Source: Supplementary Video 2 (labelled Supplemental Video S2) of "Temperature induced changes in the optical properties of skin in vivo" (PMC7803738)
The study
The authors measure absorption and scattering of light by the ears of living, anaesthetised albino BALB/c mice at 25, 36 and 60 °C, and use reflectance confocal microscopy to monitor tissue structure during heating.

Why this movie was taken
It is the imaging companion to the optical measurements; Video S1 shows the ear at 25 °C, and this one shows ear tissue being heated from 25 to 60 °C by a temperature-controlled aluminium plate. There is no dye or fluorescent marker: the grey image is reflected 830 nm laser light, brighter where tissue reflects more. Single panel after a title card; imaging depth about 100 µm, resolution about 1.5 µm lateral and 5 µm axial, field of view 750 × 560 µm (printed). In the matching still figure, dashed arrows mark a blood vessel wall, dotted arrows erythrocytes inside the vessel, and solid arrows a hair follicle; the same arrow styles appear here, presumably with the same meaning. Frame interval and the temperature at each frame are not stated.

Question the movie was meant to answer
Does the structure of the ear skin, including its vessel, blood, follicles and collagen, change during heating, and if so how and where?

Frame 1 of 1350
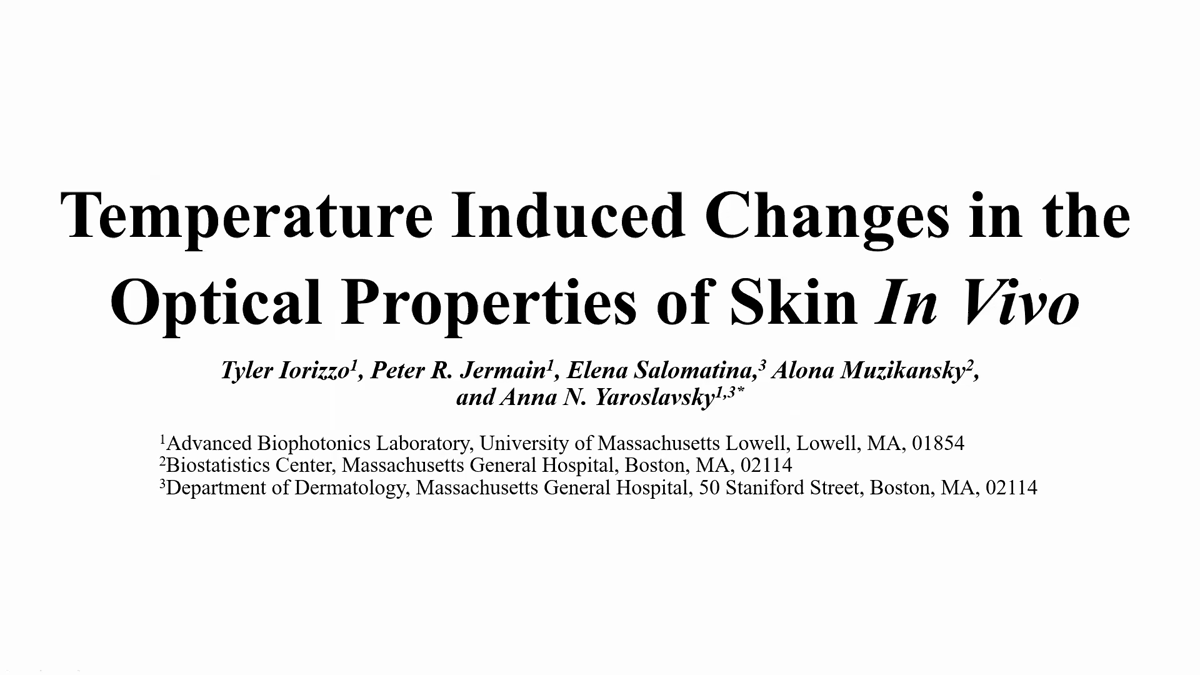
The mouse ear is a thin sandwich: two sheets of skin over a central cartilage plate, each with a thin epidermis, a dermis woven from collagen, and hair follicles with their sebaceous glands. Arterioles, capillaries and venules run through the dermis, feeding the tissue and carrying heat to or from a body part that normally sits well below core temperature. Because BALB/c mice are albino, melanin contributes almost nothing, so reflected 830 nm light should come mainly from refractive index mismatches: collagen fibres against ground substance, keratin in hair shafts, and erythrocytes against plasma.

Heating from 25 to 60 °C pushes this tissue from a cool resting state through body temperature into injury. In other skin studies, mild warming dilates vessels and speeds flow, whereas temperatures above the mid-40s damage endothelium and erythrocytes and can stop flow. Near 60 °C cellular proteins coagulate and collagen begins to lose its triple helix, depending on how long the heat lasts. Any of these could alter scattering or blood absorption.

The opening frame is only the title card, so it shows no tissue; whether blood is flowing, and how vessel, follicles and collagen look before heating, must wait for the first skin images.

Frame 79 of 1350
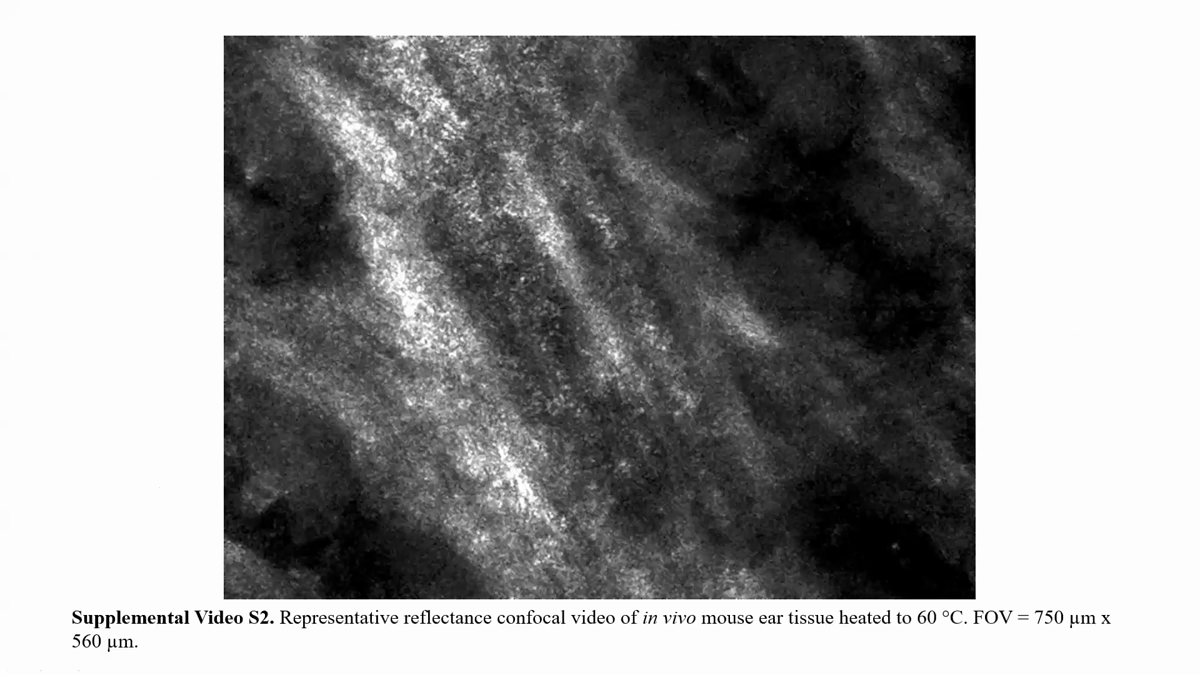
The dermis appears here in its first view, about 100 µm deep, and its tissue is still organised into distinct, aligned compartments, with no sign yet of a uniform coagulated haze. Strongly reflecting bands run roughly parallel across the field. They are probably collagen-rich dermis and the connective tissue sheathing a vessel, since densely packed fibrils backscatter strongly.

Between two of these bands lies a darker, grainy lane about 100 µm wide. It is probably a vessel lumen, with erythrocytes giving the bright specks. The unheated companion movie shows the same site at 25 °C, where this lane is wider, about 125–130 µm, and darker, with thinner, dimmer bands. The wall and blood may therefore already have changed before this first view, although another depth or detector setting could contribute. The weakly reflecting patches to either side may be follicles, sebaceous glands or other cell-rich tissue.

With only one view and no temperature given, neither blood flow nor any heat response can be judged within this clip; this view serves as its reference.

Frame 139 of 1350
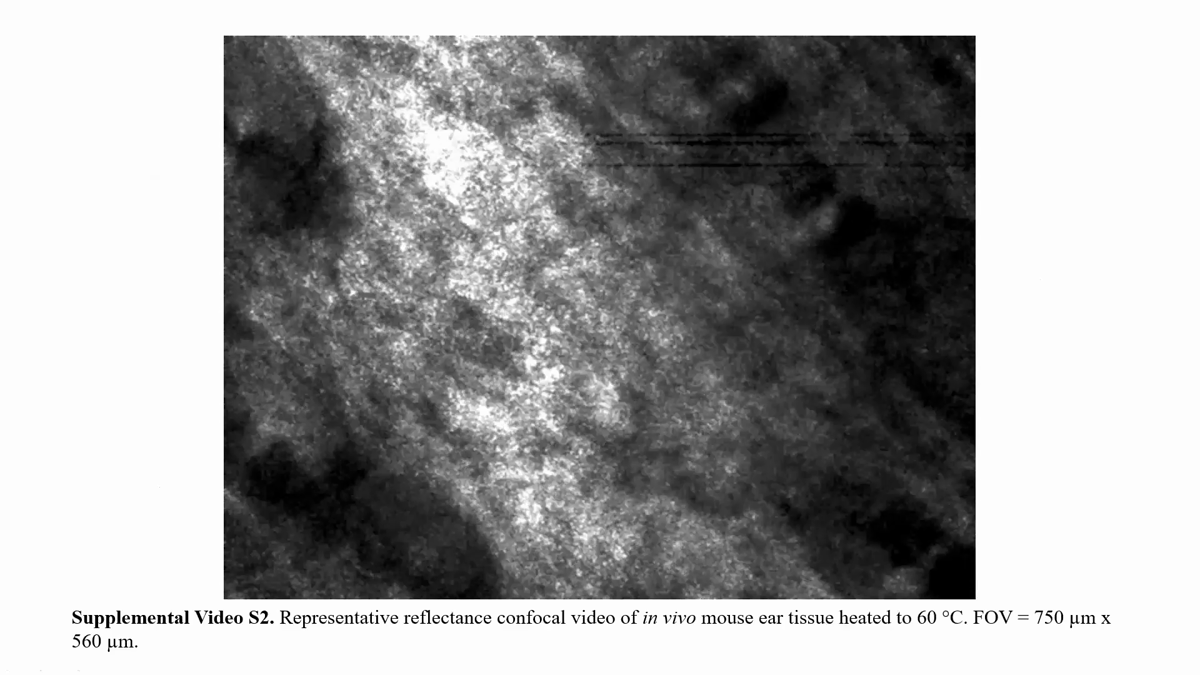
The dermis starts to move before it changes appearance. The vessel-like lane, its bands and the dark compartments slide together by 25–30 µm, faster from view to view, while the bands and the specks between them brighten. Then the bands and lane give way to a patchy, strongly reflecting mesh, and the slide is fastest at that moment. The same ear at 25 °C, in the companion movie, stays within about 2 µm and keeps its brightness, so the motion belongs to the heated preparation, probably through thermal expansion, swelling or relaxation on the plate.

The dark compartments on both sides can be followed through the change as it happens, so this is the same site. Either heat makes wall and blood scatter more, or the moving ear carries a different layer into the thin focal plane; the temperature is unknown and both may contribute.

Before the change, the specks in the lane rearrange more than the bands beside them. That favours a vessel lumen with moving erythrocytes, although no single cell can be tracked. The lane's disappearance does not by itself show that the vessel closed or that flow stopped.

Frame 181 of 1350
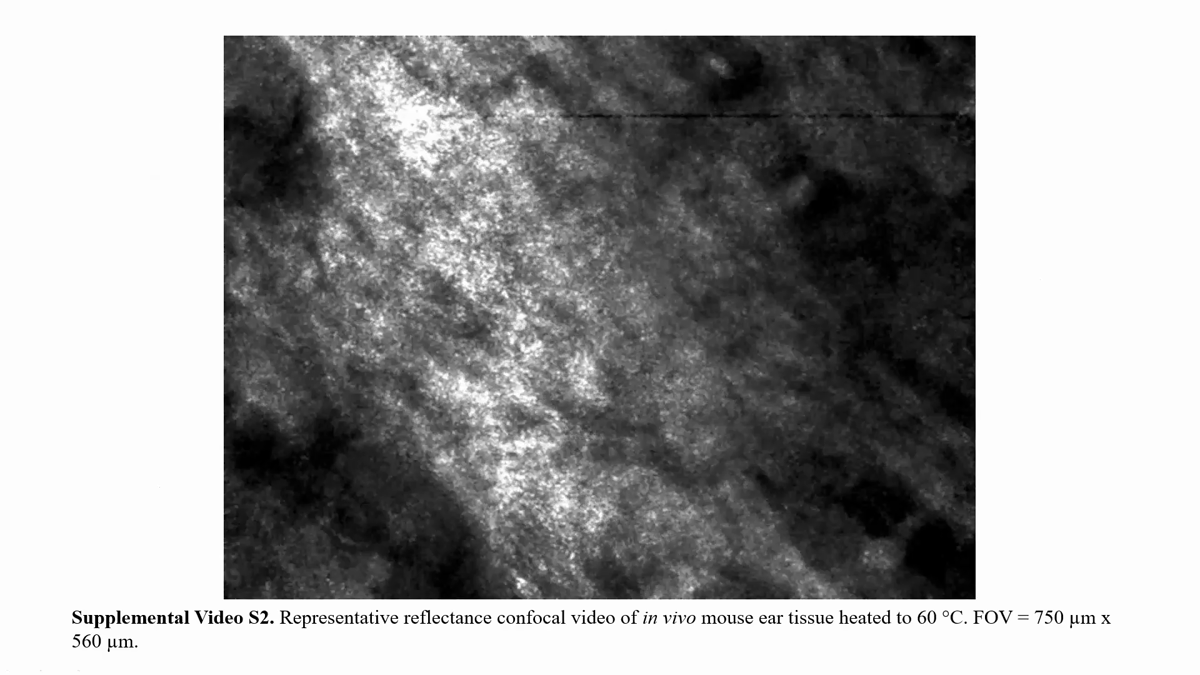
The dermis is settling after its sudden shift. The mesh, the dark compartments and the round structures to its right all slide together by a few tens of micrometres, quickly at first and then much more slowly. Such shared, decelerating motion fits an ear relaxing on the plate, perhaps through slight thermal expansion or swelling, better than local contraction of a vessel or of collagen.

The mesh keeps the same bright and dark patches as it moves, unlike the rearranging specks seen earlier in the lane. It is therefore probably fixed matrix, mainly collagen, rather than flowing blood. Its brightest part becomes slightly less intense, so there is no progressive rise in scattering to suggest coagulation; a small focus change could explain the dimming.

Two dark, rounded structures with reflecting cores beside the mesh are probably hair follicles cut obliquely, with keratin in the shaft reflecting strongly. They persist without visible collapse. The lane has not returned, so vessel flow remains unassessable here.

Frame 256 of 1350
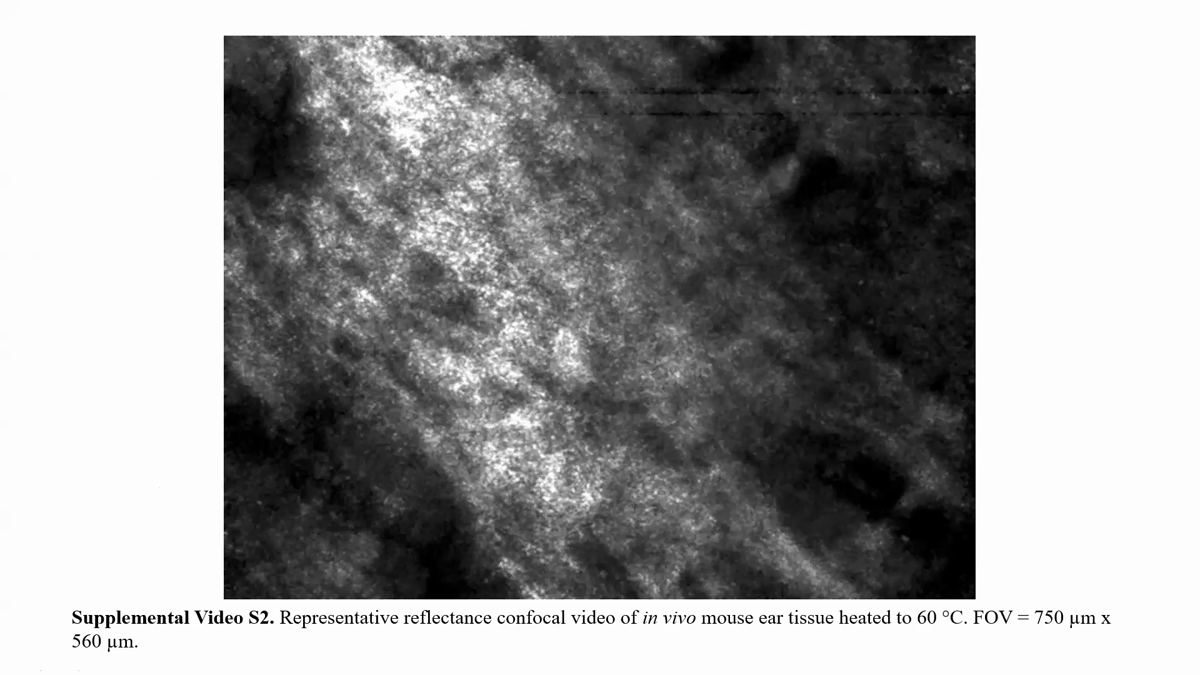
The dermis is coming to rest on the warming plate, with its collagen architecture still intact. The mesh, the dark compartments and the probable follicle beside it move together by roughly 25 µm, mostly in the first half of the interval, then almost stop. That continues the earlier whole-ear settling, and landmarks keep their spacing to within about 1%, so collagen is not contracting strongly here.

As the movement slows, several dark, rounded pockets about 20–40 µm across become clearer within the mesh and then persist. They are probably gaps between collagen bundles, holding cells, lipid or small vessels cut across. Over the same period the upper follicle's reflecting core, probably keratin, brightens by about a fifth. Gains in contrast in two unlike structures most likely reflect a slight depth change. Oedema separating the bundles is possible, but the paired pockets do not keep moving apart.

The mesh keeps its coarse pattern without becoming uniformly bright or smooth, and its reflectance falls slightly, so progressive coagulation is not supported in this interval. No vessel lumen is identifiable, and blood flow still cannot be judged.

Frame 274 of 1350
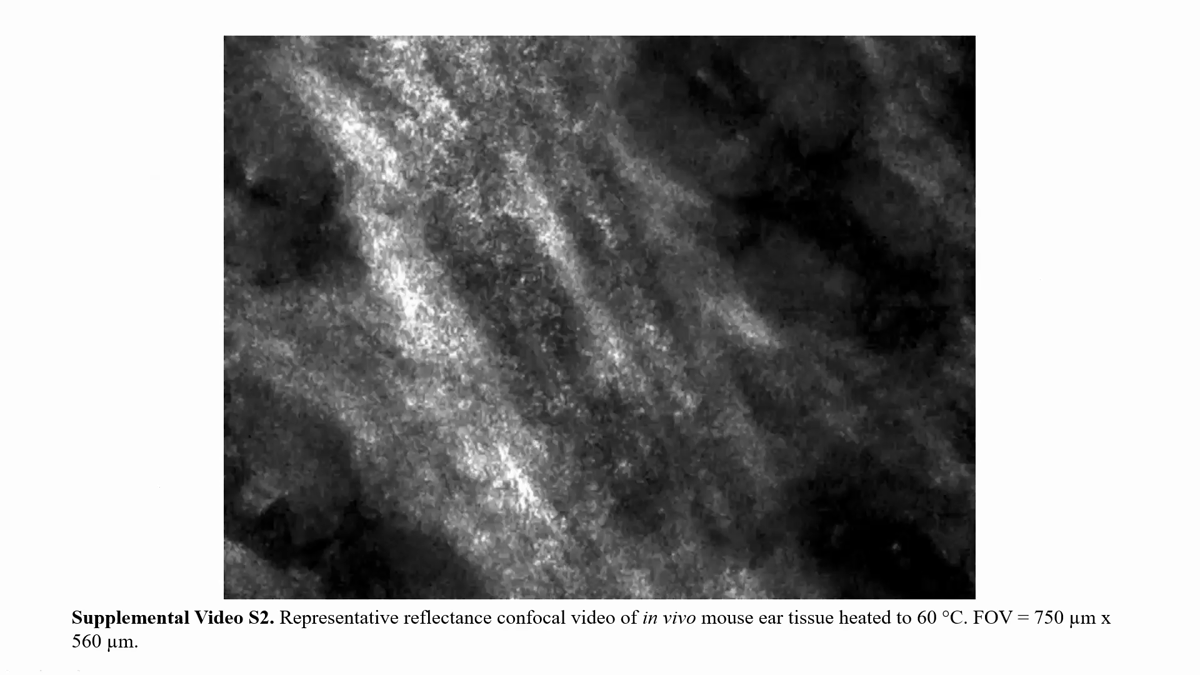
The dermis stays essentially still, then in one step shows the banded architecture of the first tissue views again. The collagen mesh, its dark pockets and the neighbouring follicle barely move until just before the end. Then strongly reflecting parallel bands replace them, with a darker, grainy lane about 100 µm wide between two bands.

This is the recording starting again, not a tissue response: even the arrangement of specks in the lane matches the opening view. Moving erythrocytes could not return to the same places, and living tissue could not rebuild its collagen so abruptly.

The lane's return therefore does not show that the vessel reopened, nor that its earlier loss was only a shift of focus. The order within one pass is vessel first, mesh later, and the mesh may be either heat-altered wall and blood or another layer of the ear.

The lane remains a candidate vessel, its specks probably erythrocytes and its bright borders wall and collagen. One view cannot show whether blood is flowing, and the temperature remains unknown.

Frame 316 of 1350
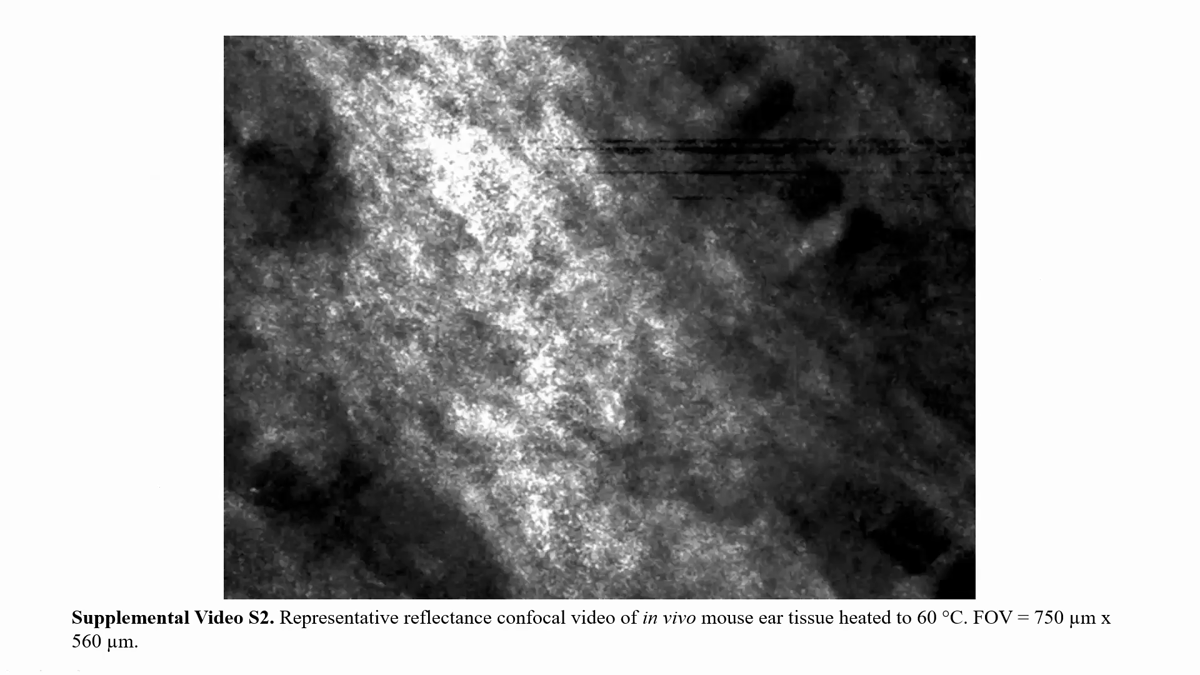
The candidate vessel probably still carries moving blood for most of this interval. Its lumen stays about 95–115 µm wide, without narrowing, while the specks inside rearrange from view to view more than the bordering bands do, as erythrocytes replacing one another would. Flow direction and speed cannot be read.

The whole tissue meanwhile begins to slide, by 25–30 µm before the lane is lost and faster at each view. The lumen brightens by up to about 40% and parts of the wall brighten too. In other work, heated erythrocytes round up and aggregate into a solid mesh (PMC12266081), which would scatter more; a drifting focal plane is the alternative.

A strongly reflecting mesh then replaces lane and bands within one view, as the tissue jumps another 15–20 µm the same way. The dark compartments and the dark gaps beside the follicles can be followed across this step, so the site is the same, although a depth shift remains possible. The whole sequence repeats the first pass down to its specks, so this is replayed footage, not a second heat response.

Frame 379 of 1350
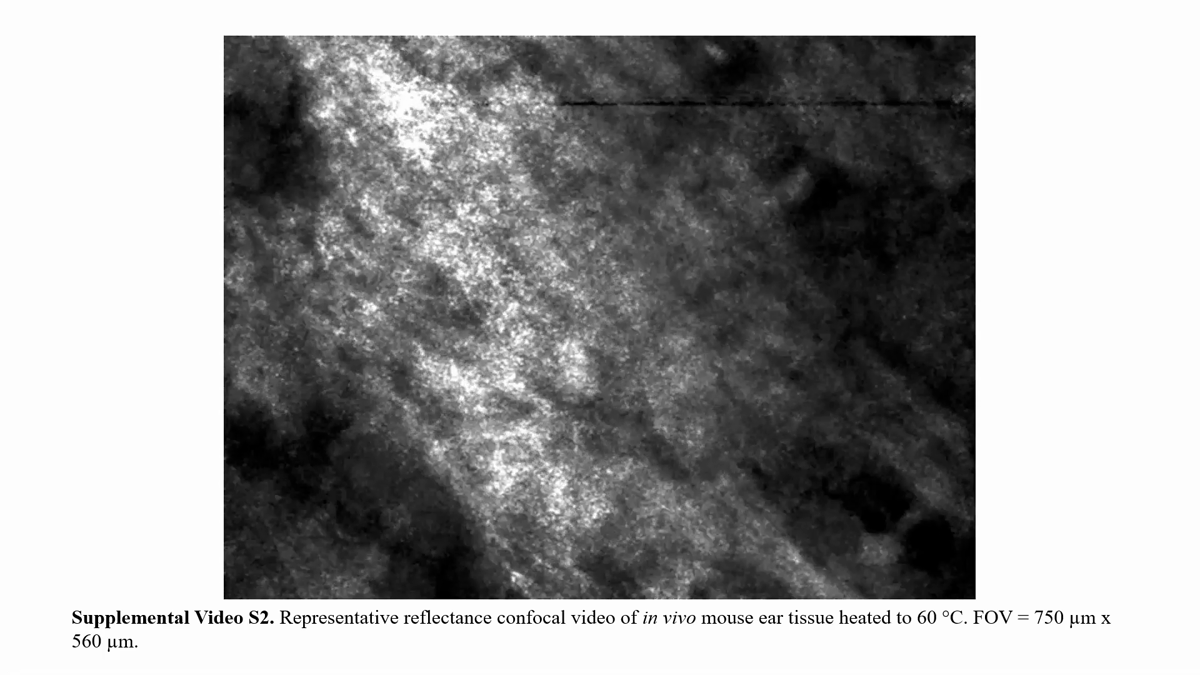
The dermis is settling again after its jump, moving as one piece with its collagen scaffold intact. The mesh, the dark compartments and the probable follicles shift together by roughly 55 µm, mostly in the first half of the interval, then creep. The mesh keeps its coarse pattern and even the pocket at its centre. Landmarks draw together by no more than about 1%, so local collagen shrinkage is at most slight, and coagulation should blur this texture. Whole-ear relaxation or slight expansion fits better.

The mesh dims slightly overall. The upper follicle's reflecting core, probably its keratin shaft, is visible from the start and dims a little while the tissue moves fastest, whereas a reflecting patch beside the lower dark ovals brightens. Such mixed changes suggest that the focal plane is passing through a slightly different depth.

The jump, decelerating slide and dimming are the earlier footage replayed, so this is neither independent evidence nor a later stage of heating. With no lumen in view, blood flow cannot be judged.

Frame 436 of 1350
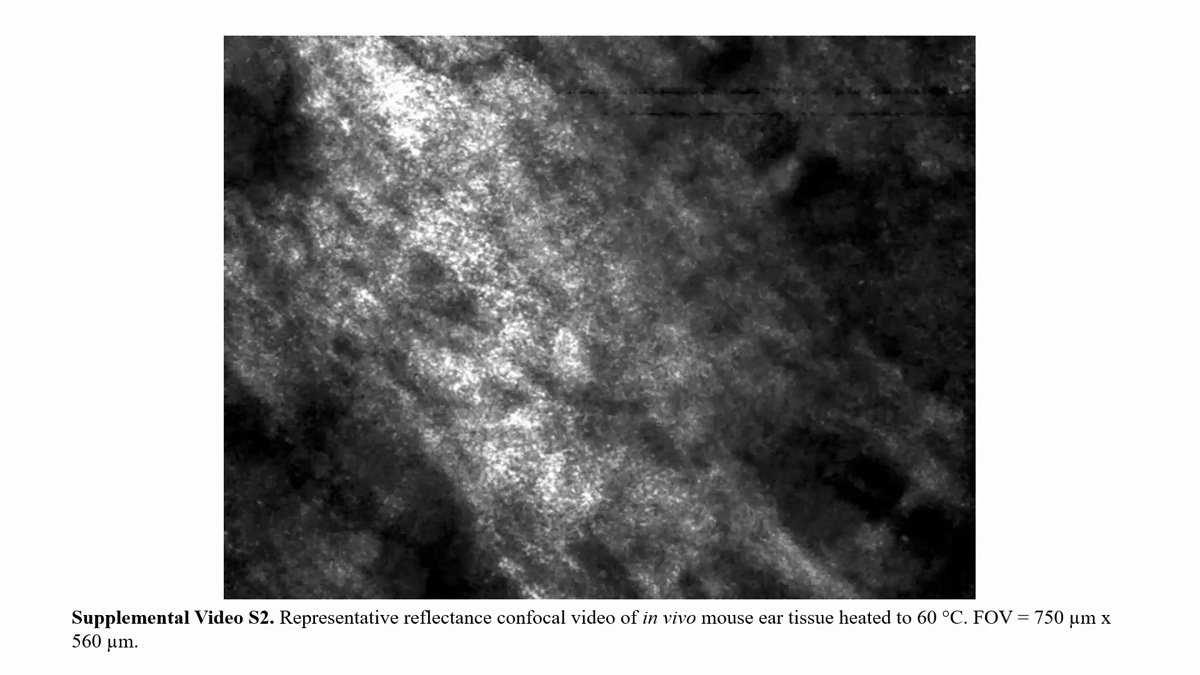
The dermis has nearly come to rest, its collagen scaffold unchanged. The mesh and the neighbouring probable follicles creep together by only about 15 µm, and the mesh is almost still by the end. Landmarks within it, such as a bright oval and the two adjacent dark pockets, keep their spacing, so the collagen is not contracting measurably here.

One of the pockets darkens and gains sharper edges without the pair moving apart. The upper follicle's reflecting core brightens by about a sixth, while the reflecting patch beside the two dark ovals near the lower follicle dims by a similar amount; the ovals themselves stay dark. Opposite changes in neighbouring structures fit a slight depth shift of the ear better than oedema or protein coagulation, which should alter the matrix itself. The mesh also stays coarse and patchy rather than turning uniformly hazy.

This is the same settling as in the first pass, repeated in fine detail, so it adds no later stage of heating, and with no lumen in focus it says nothing about blood flow.

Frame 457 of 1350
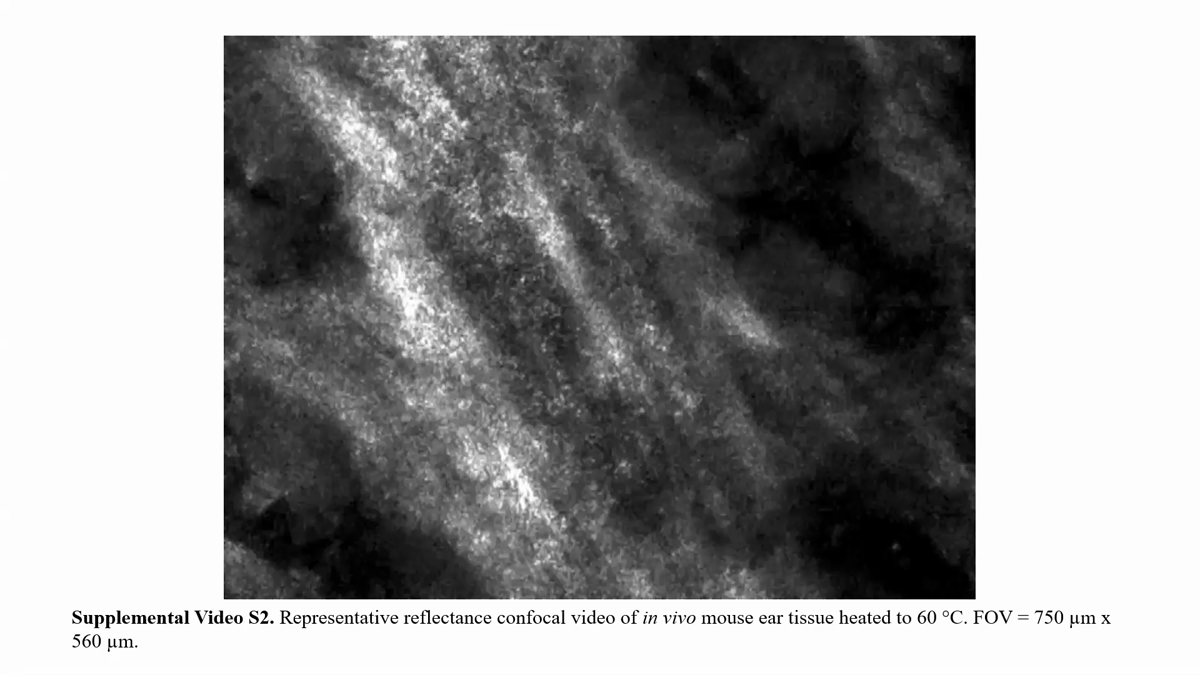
The dermis sits almost motionless on the plate for most of this interval, with the collagen mesh, its paired pockets and the bright oval beside them keeping their spacing. Then, in a single step, the banded architecture and the grainy candidate vessel return, the lane again about 100 µm wide.

Heated collagen does not regain its order this abruptly, so this is not tissue recovery. The bands have reappeared about 180 frames after their last return with the specks in the lane in the same places, which flowing blood could not reproduce, so this is a looped clip starting again.

The return therefore says nothing about vessel reopening: we are seeing the earlier state again. The bands may be the cooler tissue and the mesh a later, hotter stage, so heat-related swelling, collagen change or vessel loss cannot be excluded. A different depth could still explain the mesh, and flow cannot be judged from this single view.

